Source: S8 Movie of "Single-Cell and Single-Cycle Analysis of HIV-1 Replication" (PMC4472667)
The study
The authors use fluorescent reporter viruses, flow cytometry, western blots and time-lapse microscopy of single cells to time steps of one HIV-1 replication cycle, and to relate them to the level of the host antiviral protein APOBEC3G (A3G).

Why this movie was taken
It is the second example of an individual MT4 cell (human T-cell line) stably expressing an mCherry-A3G fusion (red) and infected with single-cycle, VSV-G-pseudotyped HIV-1(MA-GFP). GFP (green) is embedded in the viral Gag protein, so it reports late viral gene expression. Cells were stuck to an adhesive-coated glass-bottom dish. Layout: GFP upper left, RFP (mCherry) upper right, fluorescence overlay lower right; lower left is captioned as fluorescence plus DIC overlay, but looks like DIC alone in the frames checked. Images were taken every 2-5 min; the printed clock runs from 24:17 to 47:52, apparently hours:minutes after infection. No scale bar is given.

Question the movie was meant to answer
How do the levels of the late viral reporter and of mCherry-A3G behave over time in one infected cell, and how do their timings relate?

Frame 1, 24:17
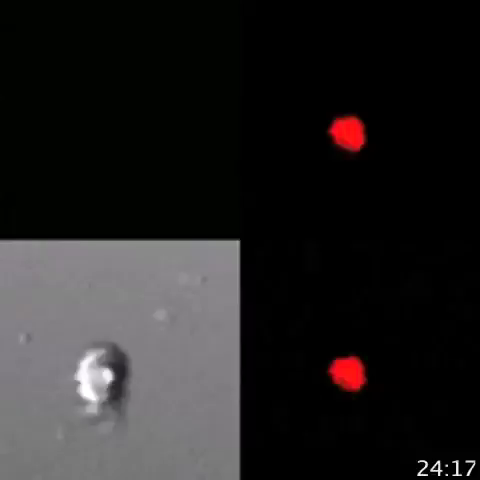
The cell here is a single MT4 T cell carrying two opposed programmes: its own antiviral defence, reported by mCherry-A3G, and an incoming HIV-1 genome, reported by GFP within Gag. APOBEC3G is a cytidine deaminase, normally cytoplasmic. In other work, A3G packaged into virions mutates and blocks reverse transcription in the next target cell. HIV-1 counters it with Vif, which recruits a CUL5-CBFβ ubiquitin ligase to send A3G to the proteasome. After integration, Tat and Rev must build up before unspliced RNA for Gag and singly spliced RNA for Vif leave the nucleus efficiently. The movie therefore asks whether A3G falls before, with or after the rise in Gag. The background does not state the virus's Vif status, so I am assuming it is functional.

At 24:17 the defence is intact and late viral expression is undetectable: mCherry-A3G is strong throughout the compact cell, while MA-GFP is absent. The A3G signal looks near display saturation, so an early modest loss, or its exclusion from the nucleus, could be hidden. DIC shows a rounded cell with a small ruffled extension at one edge, consistent with a living lymphocyte. The provirus may be silent, or still in its early, Rev-limited phase; this frame cannot distinguish them.

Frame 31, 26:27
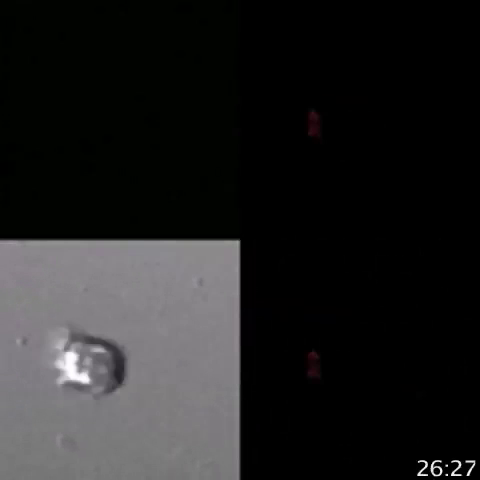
The cell still has its A3G, but the amount that passes the display threshold swings sharply, and no trend can yet be read from it. Over about two hours mCherry-A3G falls from near saturation to almost nothing by 25:09, recovers much of its brightness by 25:35, drops out again at 26:01, returns as a bright patch at 26:10 and is a faint remnant at 26:27. Each swing takes only about 10-25 minutes. Protein destroyed by the proteasome could not plausibly be remade, with its mCherry matured, that fast, so the dips are not evidence of Vif at work. MA-GFP stays undetectable, so late viral expression has not yet shown itself.

One simple reading is that the display shows only the brightest part of the A3G signal, so small changes in cell height, focus or cytoplasmic thickness could switch it on and off. Shape alone does not explain it: the cell is compact at 26:01, when A3G is nearly invisible, and elongated at 25:35, when it is bright. The surviving signal lies as a patch at one side, consistent with cytoplasm displaced by a large nucleus. Continued ruffling argues against lysis.

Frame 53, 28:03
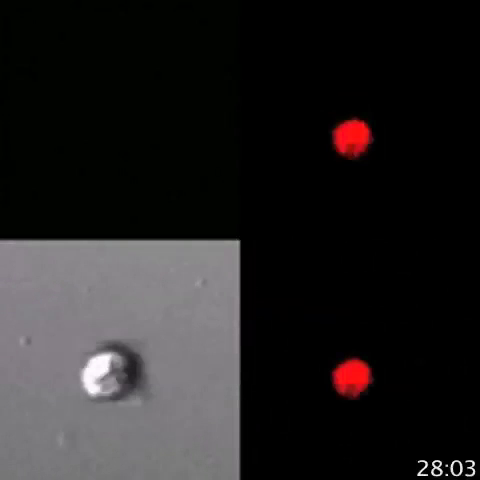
The cell still holds a large pool of A3G, which keeps moving in and out of view. mCherry-A3G is bright again at 26:36, disappears at 26:45 when the cell is stretched out, returns by about 27:10-27:19, vanishes once more at 27:28, then climbs to near saturation by 28:03, when the cell is small and round. The last step, from a patch at 27:45 to a nearly filled disc, takes about 18 minutes, probably too fast for new synthesis and mCherry maturation to rebuild the pool; bleaching cannot explain signals that come back.

Rounding probably helps at 28:03 by stacking cytoplasm into a thicker column, but it is not sufficient, because the cell is also compact at 27:28, when A3G is invisible. Cell height, focus and the position of the nucleus may matter as much, acting on a signal that lies close to the display threshold. The longest dropout so far lasts about 25 minutes, so a real loss would have to last much longer. MA-GFP remains undetectable, so A3G loss has not demonstrably begun. The rounding could be a pause in crawling or preparation for division; DIC does not resolve chromosomes to decide.

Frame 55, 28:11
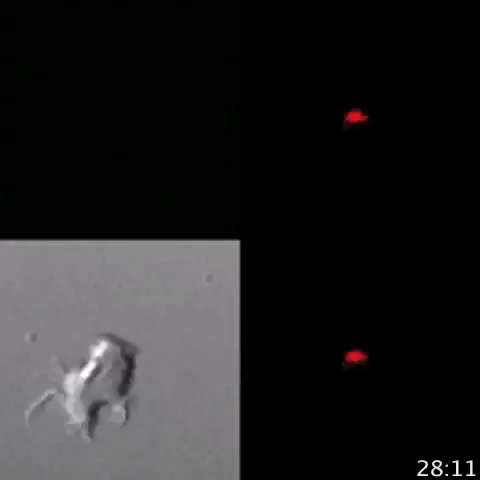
The cell abandons its rounded state and spreads again within about eight minutes, putting out several thin, branching processes from one side, probably by local actin polymerisation and renewed grip on the adhesive coating. As it flattens, detectable mCherry-A3G shrinks from a nearly full disc to a small patch in the cell body, at the end away from the processes. Proteasomal clearance of most of a large A3G pool in so few minutes is implausible. This time flattening fits the drop, since it thins the cytoplasm and pushes most of the signal below the display threshold, although earlier dips in compact cells show that shape is not the only influence. The remaining patch is probably where cytoplasm is still thick and in focus, with the nucleus and thin processes adding little.

The cell re-spreads as one body with no daughter visible, so the rounding looks more like a pause in motility than mitosis. MA-GFP is still undetectable, so late expression has yet to show. Real A3G loss would have to outlast these swings.

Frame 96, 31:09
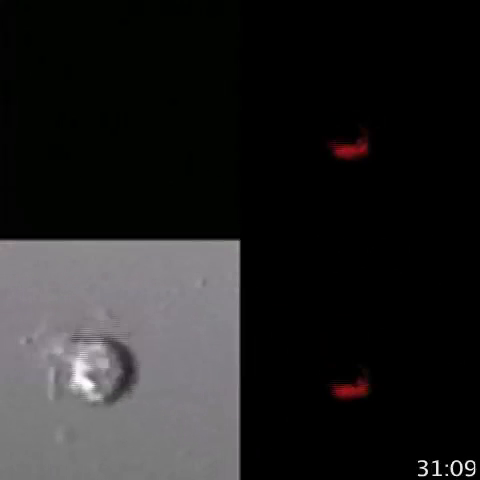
The cell draws in its long processes and rounds its body but stays polarised. Ruffles and a thin lamella keep re-forming at its edge and shift around it, probably as actin assembly moves from one sector to another. The visible mCherry-A3G swings round too, staying roughly opposite the protrusions as a patch or crescent. This fits a crawling T cell, in which the nucleus usually lies forward and much of the cytoplasm collects in the rear, where A3G would be thickest.

A3G is bright again within about ten minutes of 28:11, comes close to saturation in places at 28:46, 29:20 and 30:12, and dims between these peaks. It never refills the nearly full disc seen at 28:03, so polarity and the position of the nucleus probably matter as well as thickness. The A3G signal averaged over each hour falls only modestly and stays within the range of its own swings, so these three hours show no clear loss. MA-GFP remains undetectable, so neither late expression nor Vif-driven A3G clearance can yet be shown.

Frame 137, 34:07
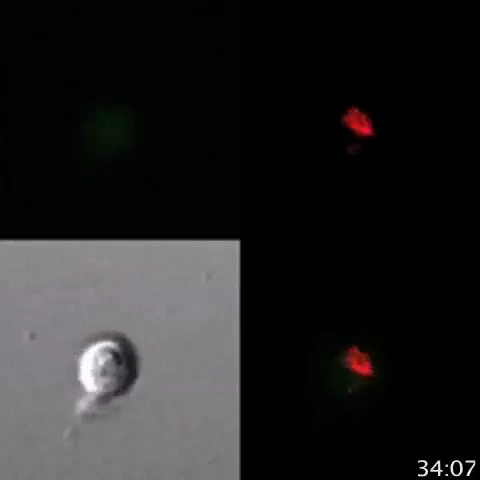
The provirus has entered its late phase: the cell is now accumulating Gag. MA-GFP first rises above background around 32:15, is barely visible as a haze by 32:40 and brightens slowly into a faint glow over the cell body by 34:07. Because GFP must mature and build up before it is detectable, Gag translation probably began somewhat earlier, once Rev was exporting unspliced RNA. The glow is diffuse and without puncta, as expected for dispersed Gag, but it is too dim and blurred to show whether Gag has reached the plasma membrane.

mCherry-A3G is still bright as Gag appears. At 32:49 it covers as much of the cell as at almost any time since 28:03, and its brief dips, at 32:14 and 33:41, reverse within minutes as before. Its patch swings around the cell, staying roughly opposite the protrusion. Substantial A3G loss therefore did not clearly precede detectable late expression. Its peaks become somewhat lower after 33:20, which could be the start of a decline but is within earlier fluctuations. Vif RNA also needs Rev for export, so Vif is probably rising at about this time. The cell remains rounded, polarised and motile, with no sign of viral toxicity.

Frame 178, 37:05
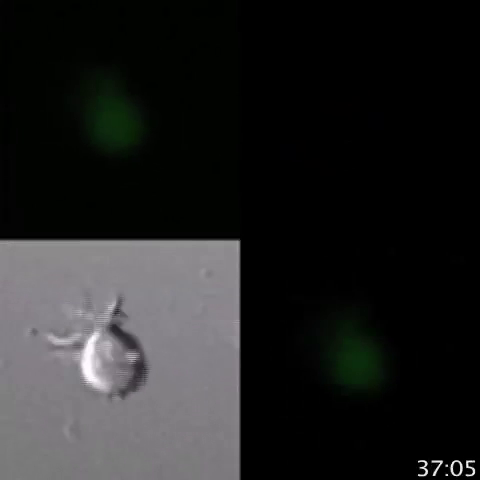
The cell has now lost its detectable A3G while Gag keeps accumulating, as expected if Vif and Gag are made in the same Rev-dependent phase. The mCherry-A3G patch breaks up into a thin, ragged ring around the body at 34:16-34:20, is gone by 34:25, and stays undetectable as the cell extends, retracts and rounds at 34:42 and 35:34. Earlier dropouts reversed within about 25 minutes; this one lasts the remaining two and a half hours through every change of shape, so it is a real loss of visible A3G.

The likely cause is Vif-directed proteasomal degradation outpacing A3G synthesis. The abrupt disappearance probably marks a falling pool crossing the display threshold, so degradation may have begun earlier and some A3G may remain. Bleaching is a weaker explanation: in a companion movie of the study, a neighbour without the viral reporter still shows mCherry-A3G hours after the infected cell has lost it.

MA-GFP nearly triples between 34:07 and 37:05 and remains diffuse; by 37:05 it tapers toward newly extended, branching processes, so Gag probably fills their base. Detectable Gag thus precedes A3G's disappearance by roughly two hours, although the two reporters' detection limits differ. Continued motility argues against A3G being lost through cell death.

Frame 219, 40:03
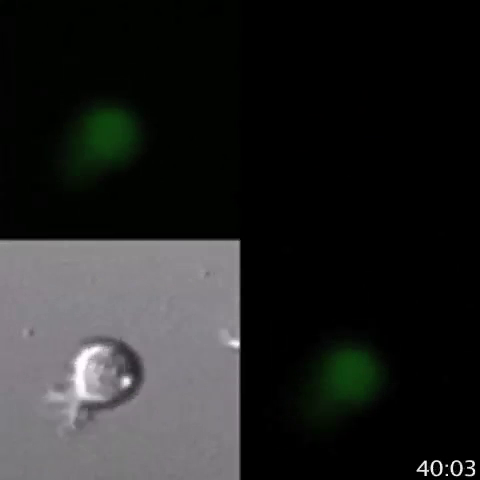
The cell keeps making Gag while its A3G stays below detection, so the late phase now looks sustained. The MA-GFP signal summed over the cell rises by about two-thirds between 37:05 and 40:03. Rounding at 38:06 briefly adds intensity at the centre by thickening the cell, but the gain remains when the cell is polarised again, so it is a net gain in Gag. The signal remains diffuse and fills the base of each new protrusion, with no rim or puncta to show assembly at the plasma membrane, though blur could hide either.

mCherry-A3G does not return even when the cell rounds at 38:06 and 38:36. Visible Gag in the same cell makes a lasting focus shift a weaker explanation. Continuing Vif-driven degradation probably removes newly made A3G as fast as it appears.

Between 39:02 and 39:33 the cell swaps a thin, looped lamella for protrusions on another side, so its cytoskeleton can still repolarise. A refractile granule persists, possibly a vacuole or lipid droplet, and is not in itself evidence of dying.

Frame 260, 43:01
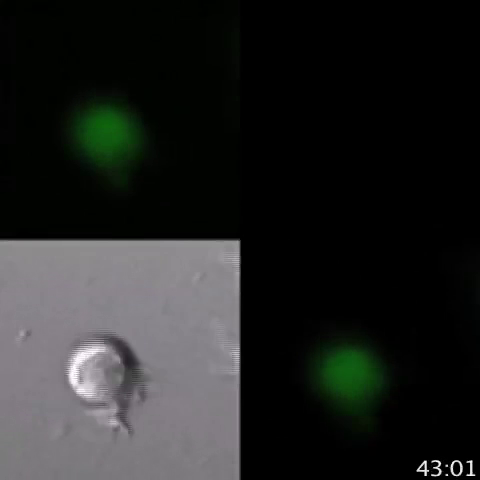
The cell is still building up Gag, now faster than it loses any to decay or release. MA-GFP is clearly brighter at 43:01 than at 40:03, and since the cell has a rounded body with short protrusions at both times, shape alone is unlikely to explain the gain. mCherry-A3G stays undetectable, about eight hours after it vanished, consistent with continuing Vif activity.

Gag follows cytoplasm into each new protrusion, as faint lobes at 41:30, 42:00 and 42:31, but is brightest over the thick body. Thin processes have much membrane for their volume, so strong membrane enrichment should make them relatively bright; much of the visible Gag is therefore probably still cytosolic. Blur could hide assembly sites.

The cell repeatedly changes its protruding side, even swinging to the opposite side by 42:31, yet its body barely travels. Its actin machinery remains active, but polarity is unstable, perhaps because the adhesive holds it. Similar earlier behaviour argues against a viral cause.

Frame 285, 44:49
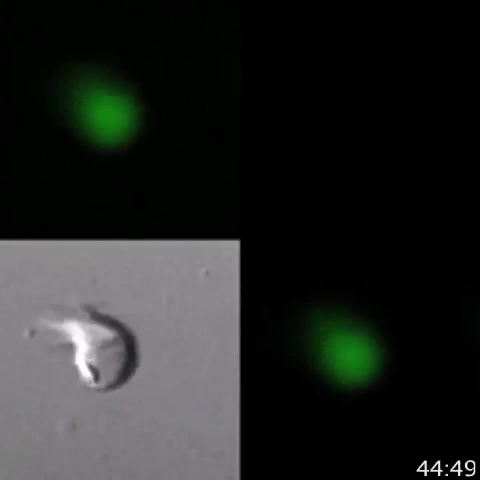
The cell keeps its late phase going while its whole internal polarity swings round. After briefly pulling in its fronts at 43:22, it shifts its protrusions from one side through the adjacent sectors to the opposite side by 44:15, and the dark intracellular granule relocates with them, staying roughly opposite the leading side. This suggests that the cell's contents reorient along with its actin front.

At 43:57 the protrusions include rounded, bleb-like lobes, and at 44:32 a knob sits on a narrow neck. Local contractility may be squeezing cytoplasm outward. By 44:49 the cell has replaced the knob with a thin, fan-like lamella, so this is reversible motility rather than apoptotic blebbing.

MA-GFP streams into the thicker protrusions at 44:15 and 44:32, again fitting mobile cytosolic Gag. The signal summed over the cell rises by nearly a third across the interval, so Gag is still accumulating; the last jump in its peak, at 44:49, coincides with a more compact body and is partly shape. mCherry-A3G stays undetectable. A neighbour grazing the field at 43:57 also contains Gag without visible A3G, but too little of it is seen to compare.

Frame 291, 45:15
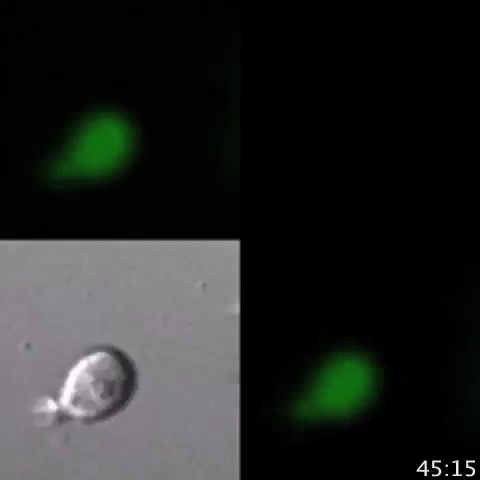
The cell drops one front and builds another within minutes, and its Gag moves with the cytoplasm. Through 45:07 the lamella thins and breaks into faint, ragged processes while the body stays compact. By 45:15 those processes are gone, the body is broader and oval, and a short knob on a narrow neck projects from an adjacent side. Actin assembly has probably shifted to this sector, with cortical contraction pushing cytoplasm into it.

MA-GFP extends as a tapered lobe toward the knob. Over the body it becomes flatter and slightly less peaked, as expected if the same Gag spreads through a wider, thinner cell. This need not mean Gag loss or release, and supports compaction as a contributor to the brighter peak at 44:49. Better focus could also sharpen the outline.

The granular interior now shows no single granule clearly opposite the protrusion, so the granule is a less reliable polarity marker than I suggested. mCherry-A3G remains undetectable, consistent with its continued suppression.

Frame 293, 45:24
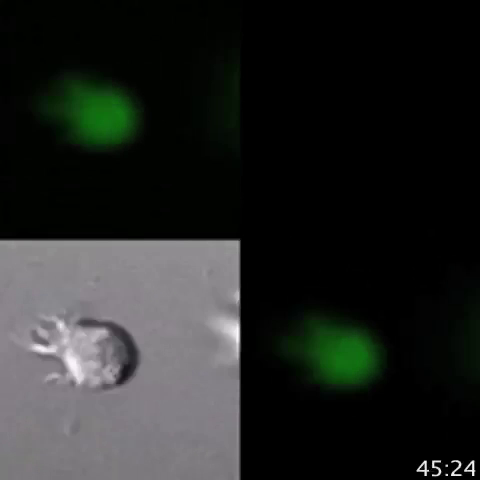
The cell replaces its single knob with a fan of several branching, finger-like processes on the adjoining sector, all within about nine minutes. A contraction-driven bulge has probably given way to actin-driven extension, with new fingers gripping the adhesive. No detached fragment is visible, so the knob was more likely withdrawn or remodelled than shed, again unlike apoptotic breakup. The body rounds slightly and shifts by up to a third or so of its width, although apparent movement of nearby specks suggests that some of this is field drift.

MA-GFP redistributes with the shape, fading forward in two soft lobes toward the fingers while staying brightest in the thick body opposite them. The finest processes show little signal, as expected for largely cytosolic Gag, though blur would dilute a thin membrane pool. Peak brightness hardly changes, so net Gag gain cannot be judged over this interval. mCherry-A3G remains undetectable, and the neighbour re-entering the field likewise shows faint Gag without visible A3G.

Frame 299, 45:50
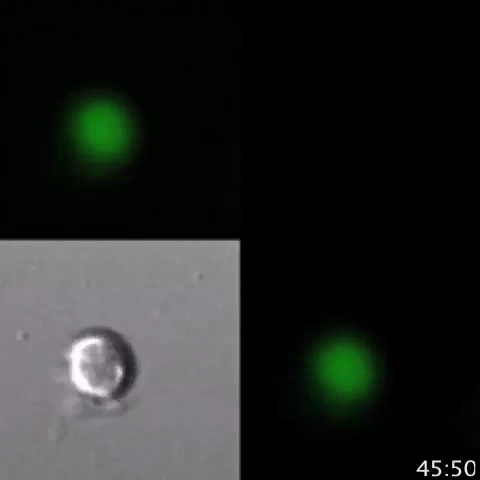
The cell pulls in its branching front and rounds up, gathering its cytoplasm into a compact, nearly spherical body. Most of the fingers collapse to short, blurred lobes by 45:33, probably as actin extension gives way to cortical contraction. At 45:41 the cell tries an adjacent sector, sending out a narrow neck with a bent foot, but by 45:50 only a faint, low fringe remains there. These brief, shifting fronts again fit unstable polarity, and the smooth, intact outline argues against lysis. Rounding alone does not show mitosis, since no chromosomes or division furrow are resolved.

MA-GFP follows these changes: its forward lobe withdraws, a faint extension enters the new process at 45:41, then nearly all the signal returns to the body. Its slightly brighter centre at 45:50 is probably compaction rather than new Gag. mCherry-A3G stays undetectable even in this rounded, thicker cell, so the shape test again supports real depletion, probably maintained by Vif.

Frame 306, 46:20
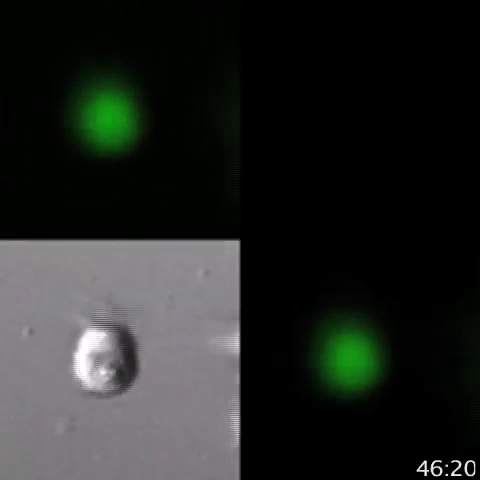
The cell swings its protrusive front about halfway round its perimeter in half an hour. The low fringe becomes branching processes by 45:59, then a narrower, forked process on the adjoining side at 46:07. Between 46:12 and 46:16 the cell pulls this process in, narrows its body and starts a small ruffle on the next sector, opposite where the sequence began. Actin assembly probably moves between neighbouring sectors as each front loses its grip or is withdrawn by contraction.

A refractile granule reappears roughly opposite the fronts at 46:07 and 46:16, so my doubt about it as a polarity marker at 45:15 was too strong; it may simply drop out of view in some orientations.

MA-GFP sends a lobe toward the side process, then withdraws and brightens as the body narrows, again more likely compaction than a burst of synthesis. mCherry-A3G stays undetectable, as it does in the faintly Gag-positive neighbour that is partly in view.

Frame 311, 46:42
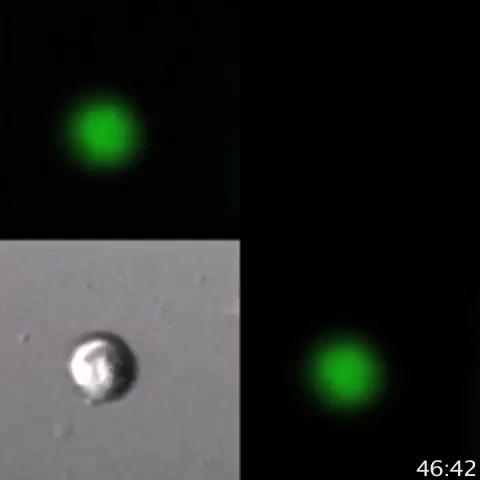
The cell completes one short cycle of extension and retraction, ending with no clear front. By 46:25 it has built the ruffle into a tapered front with fine branching processes, drawing its body into a teardrop. The refractile granule lies at the opposite end, again fitting rear positioning. Between 46:29 and 46:33 the cell rounds up, keeping only a low fringe, which is gone by 46:42. Such rapid withdrawal suggests cortical contraction pulling in a poorly anchored front. The outline stays smooth, with no sign of lysis, though the granule is no longer distinct once polarity is lost.

MA-GFP stretches toward the front, then becomes circular and slightly brighter at 46:42, again probably from compaction. mCherry-A3G stays undetectable in the rounded cell, so depletion persists. More of the neighbour enters at 46:33–46:38, showing clear Gag without visible A3G before it leaves. The same late state therefore occurs in a second cell, although its earlier A3G level was not seen.

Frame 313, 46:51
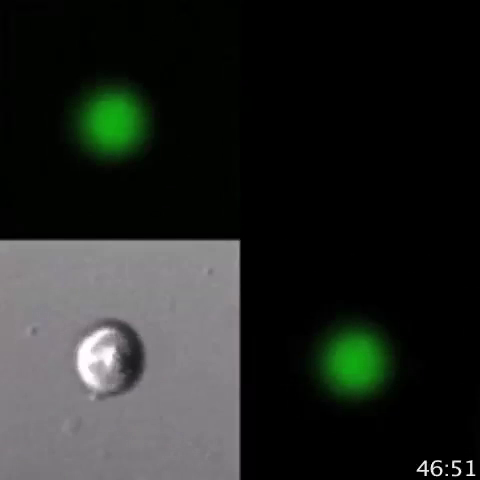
The cell pauses between fronts, keeping its actin cortex rounded and building no new lamella over about nine minutes. A tiny nub stays on the edge opposite the front that was just withdrawn, so it is probably a retraction tag or adhesion point at the former rear rather than a remnant of that front. The cell moves along with nearby specks, so most of its displacement is field drift rather than crawling. Its body becomes slightly longer along one axis, and the relief inside it is rearranged into a different patchy pattern, probably because the nucleus and organelles are turning or settling beneath a relaxing cortex. No furrow or condensed chromosomes are visible to suggest division.

MA-GFP remains diffuse and circular with almost unchanged brightness, showing that the cell is retaining its Gag and that its membrane is probably intact. mCherry-A3G stays undetectable while the cell is still thick and round, extending the evidence for stable depletion.

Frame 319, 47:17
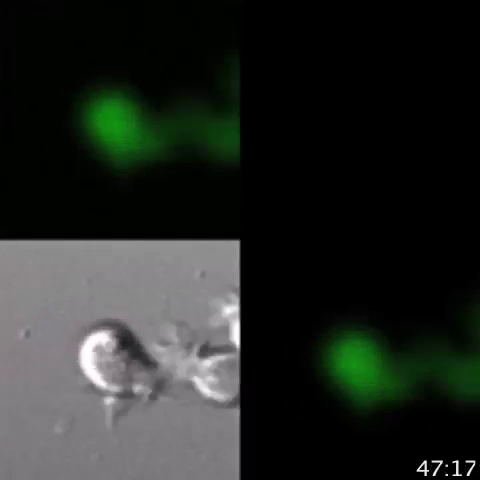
The cell ends its rounded pause and repolarises, and its new front meets, or nearly meets, processes from neighbouring T cells. By 47:08 it has spread a thin lamella beneath its lower edge. By 47:17 most of that has narrowed to a stalk, probably still anchored to the adhesive, while the body is drawn into a teardrop toward the neighbours. Their ruffled processes advance within about nine minutes, too far for the slight field drift to explain. Adhesion molecules may hold such contacts, but the frames do not show a stable junction, fusion or a virological synapse.

MA-GFP first follows cytoplasm into the lamella, then extends toward the neighbours and flattens over the body, consistent with spreading rather than Gag loss. A dim bridge joins the cells' signals, but the neighbours contain their own Gag and blur could merge the two, so transfer cannot be inferred. mCherry-A3G stays undetectable in all the visible cells, matching their shared late state.

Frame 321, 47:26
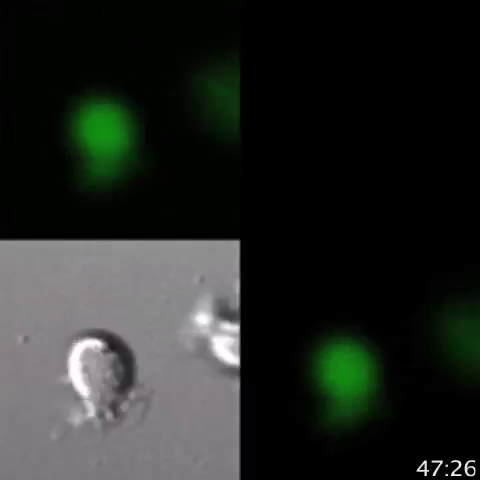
The cell breaks off its brief meeting with the neighbours and repolarises toward its lower edge. The taper facing them is withdrawn within about nine minutes, and the neighbours pull their own processes back too, leaving a clear gap with no visible tether. Any contact was therefore transient and weakly adhesive, which argues against fusion or a lasting virological synapse.

The new front, a ragged fringe with thin, looping processes, forms where the stalk had been. The body also shifts that way by more than the slight field drift, so the stalk probably stayed anchored and gave actin assembly and contraction a foothold.

MA-GFP withdraws its lobe from the neighbours, sends a dimmer one into the new front and becomes rounder over the body. The dim bridge disappears, so it was probably Gag in the extended processes, perhaps merged by blur, rather than a lasting connection. The cell keeps most of its Gag, while mCherry-A3G remains undetectable in it and in the neighbour.

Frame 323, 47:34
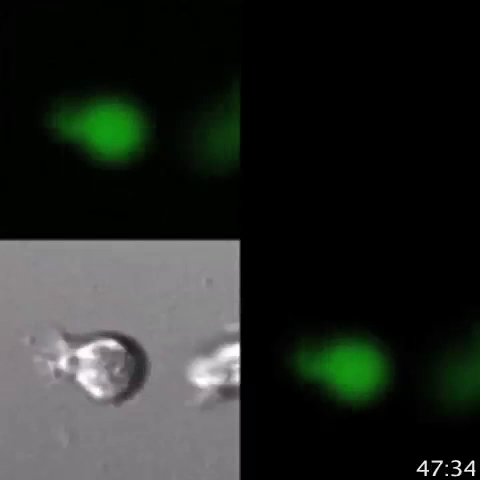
The cell gives up its lower front and builds another about a quarter-turn away, on the side facing away from the neighbours, within roughly eight minutes. It pulls the looping processes into a smooth, rounded margin and sends out a short neck ending in ragged, branching processes. The anchorage I suggested at 47:26 was therefore brief, and no membrane is seen left on the adhesive where the old processes reached, so they were probably withdrawn whole. The body moves little more than nearby specks, so the cell has mainly repolarised rather than crawled. Repulsion after meeting the neighbours is possible, but it turned similarly when alone, so unstable polarity is explanation enough.

MA-GFP leaves the lower taper and fills the new neck as a distinct lobe, fading toward the thin processes, as expected for Gag carried with cytoplasm. Peak brightness barely changes, so the cell retains its Gag. mCherry-A3G stays undetectable here and in the neighbour, which also reshapes its edge but remains separate.

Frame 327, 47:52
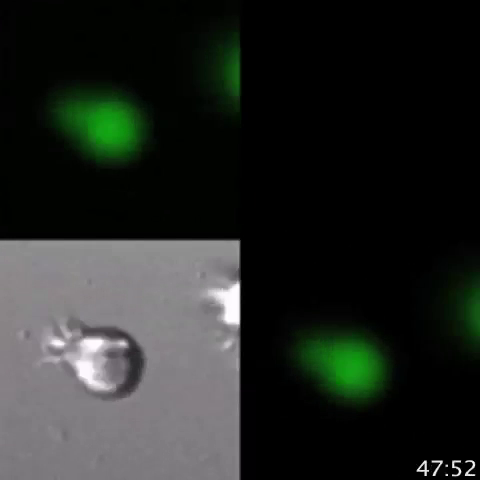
The cell holds its front on one side for the whole 18 minutes, reshaping and steering it instead of starting again elsewhere. By 47:43 the narrow neck has broadened into a low lobe with fine processes angled downward. By 47:52 the cell has replaced these with stubby, branching fingers on the adjoining upper sector and drawn its body into a teardrop. Actin assembly has probably shifted within one front, while the body barely travels, again suggesting weak or unproductive grip. The neighbour moves farther off, much more than nearby specks do, so that T cell is also motile and the two stay separate.

MA-GFP merges into a broad oval, then tapers toward the new fingers with little change in total signal, which is now nearly twice that at 43:01. mCherry-A3G remains undetectable, now about 13 hours after it vanished. The movie thus ends with a motile, intact cell whose Gag was still accumulating in its last hours: detectable Gag preceded A3G's disappearance by about two hours, and depletion then persisted. Vif-driven degradation is the likeliest cause, but it was not tested here, and the A3G signal hovered too near the display threshold to show when it first began to fall.

